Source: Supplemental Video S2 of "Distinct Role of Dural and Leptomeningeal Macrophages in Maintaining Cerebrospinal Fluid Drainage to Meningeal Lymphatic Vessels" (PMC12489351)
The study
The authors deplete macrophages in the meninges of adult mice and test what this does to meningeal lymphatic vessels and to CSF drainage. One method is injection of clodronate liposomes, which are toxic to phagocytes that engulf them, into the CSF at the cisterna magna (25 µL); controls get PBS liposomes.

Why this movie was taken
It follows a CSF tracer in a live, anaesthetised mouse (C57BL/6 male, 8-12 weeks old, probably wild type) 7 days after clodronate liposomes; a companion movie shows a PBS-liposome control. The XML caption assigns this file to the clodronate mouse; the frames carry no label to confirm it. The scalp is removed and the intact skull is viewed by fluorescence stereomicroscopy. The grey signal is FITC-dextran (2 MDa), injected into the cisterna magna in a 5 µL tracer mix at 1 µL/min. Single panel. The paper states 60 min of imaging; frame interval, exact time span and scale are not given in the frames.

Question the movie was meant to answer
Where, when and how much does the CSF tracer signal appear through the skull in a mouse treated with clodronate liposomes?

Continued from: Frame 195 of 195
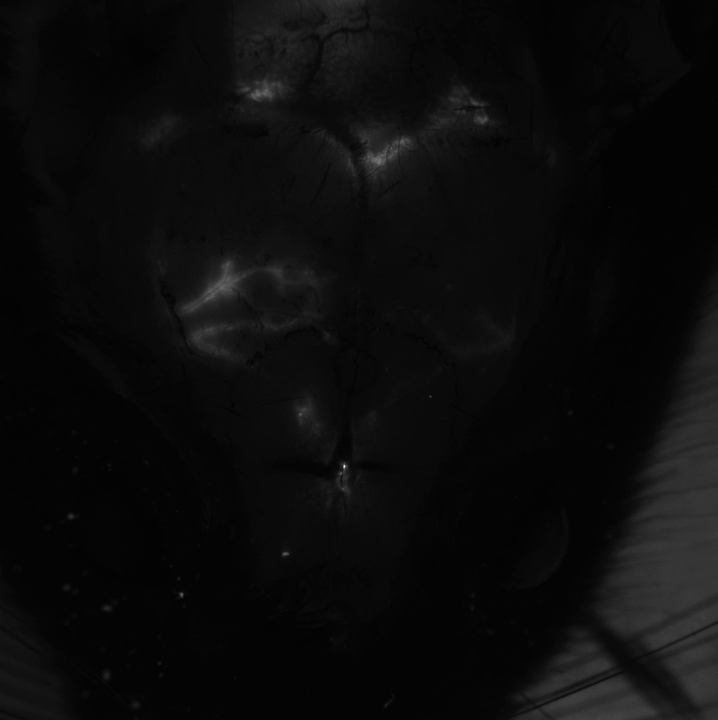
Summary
CSF carries injected tracer from the cisterna magna through the subarachnoid space. Other work shows arterial pulsation helping to move it along pial arteries. The 2 MDa FITC-dextran should stay mainly in these surface and perivascular paths. Times assume 60 minutes spread evenly; the picture renews only about once a minute.

No tracer was visible at first. It appeared over the cerebellum by 3 minutes (frames 9-12), rose steeply to about 6 minutes (frame 21), then slowly. Signal appeared beside one transverse sinus at about 11 minutes (frame 36) and the other within a few minutes. At about 21 minutes (frame 69), streaks emerged in one lateral cortex and grew from the lateral edge into a forked tree, probably along middle cerebral artery branches filled from the basal cisterns. A frontal patch appeared by 26 minutes (frame 84), a midline point at the olfactory border by about 30-32 (frames 97-105), and weaker branches in the opposite lateral cortex from about 38-40 (frames 123-132). One sinus patch and the main stem then plateaued, while caudal midline signal, branch tips and the olfactory cluster kept gaining through frame 195, with no clear washout.

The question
The movie answers where and in what order clearly for this mouse: caudally first (frames 9-57), along probable arterial branches on one side (69-105), then at rostral sites (84-132) and on the opposite side (123-157). Most of the dorsal cortex stays near baseline, and signal is still rising at several sites at the end.

Set beside the companion PBS-liposome mouse, arrival is late and weak. There, cerebellar signal begins by frame 3, olfactory midline signal by about frame 21-24 and lateral signal by about frame 36, or roughly 7 and 11 minutes against 30 and 21 here. Display brightness gained over the dorsal head is about four times greater in the control, though its background is also about twice as bright. Lateral cortical and central cerebellar signal later falls in the control but not here. This fits slower or reduced CSF transport after macrophage loss; other work reports that macrophages at the brain border regulate CSF flow, and about 68% depletion of them a week after a clodronate injection in another mouse strain [PMC10415611]. One mouse per group cannot prove it: covered cerebellum, injection loss, anaesthetic depth and camera settings may differ. Neither movie measures drainage.

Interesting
1. The stronger side differs by region: the transverse-sinus patch on one side, lateral arterial signal on the other (frames 57, 105). The sinus sides start only a few minutes apart and tissue partly covers the cerebellum, so anatomy or covering may explain part of this. Moderately sure of the lateral asymmetry, unsure of the cause. Test: repeat animals, label arteries, and score side against head tilt and needle position.

2. The olfactory midline fills early and is among the brightest sites in the control, but is late and small here (frames 97-195). It could be CSF in the cistern between frontal cortex and olfactory bulbs, which other work finds rich in tracer [PMC7706057], or tracer around the rostral venous confluence near dural lymphatics [PMC9253621]. Sure of the difference between these two mice, low confidence in an exit route. Test: two-photon imaging with labelled veins and lymphatics, then sections and tracer in cervical nodes.

3. Branch tips gain about 4-6% per image, relative to unfilled cortex, to the very end while the stem is flat (frames 183-195); in the control, lateral signal is falling by then. Delayed arrival, slow perivascular transport or poor clearance could explain this. Spread around this artery also increases after death under anaesthesia [PMC6338719], so physiology must be monitored. Test: longer imaging with heart rate recorded, small and large tracers together, in several clodronate and PBS mice.

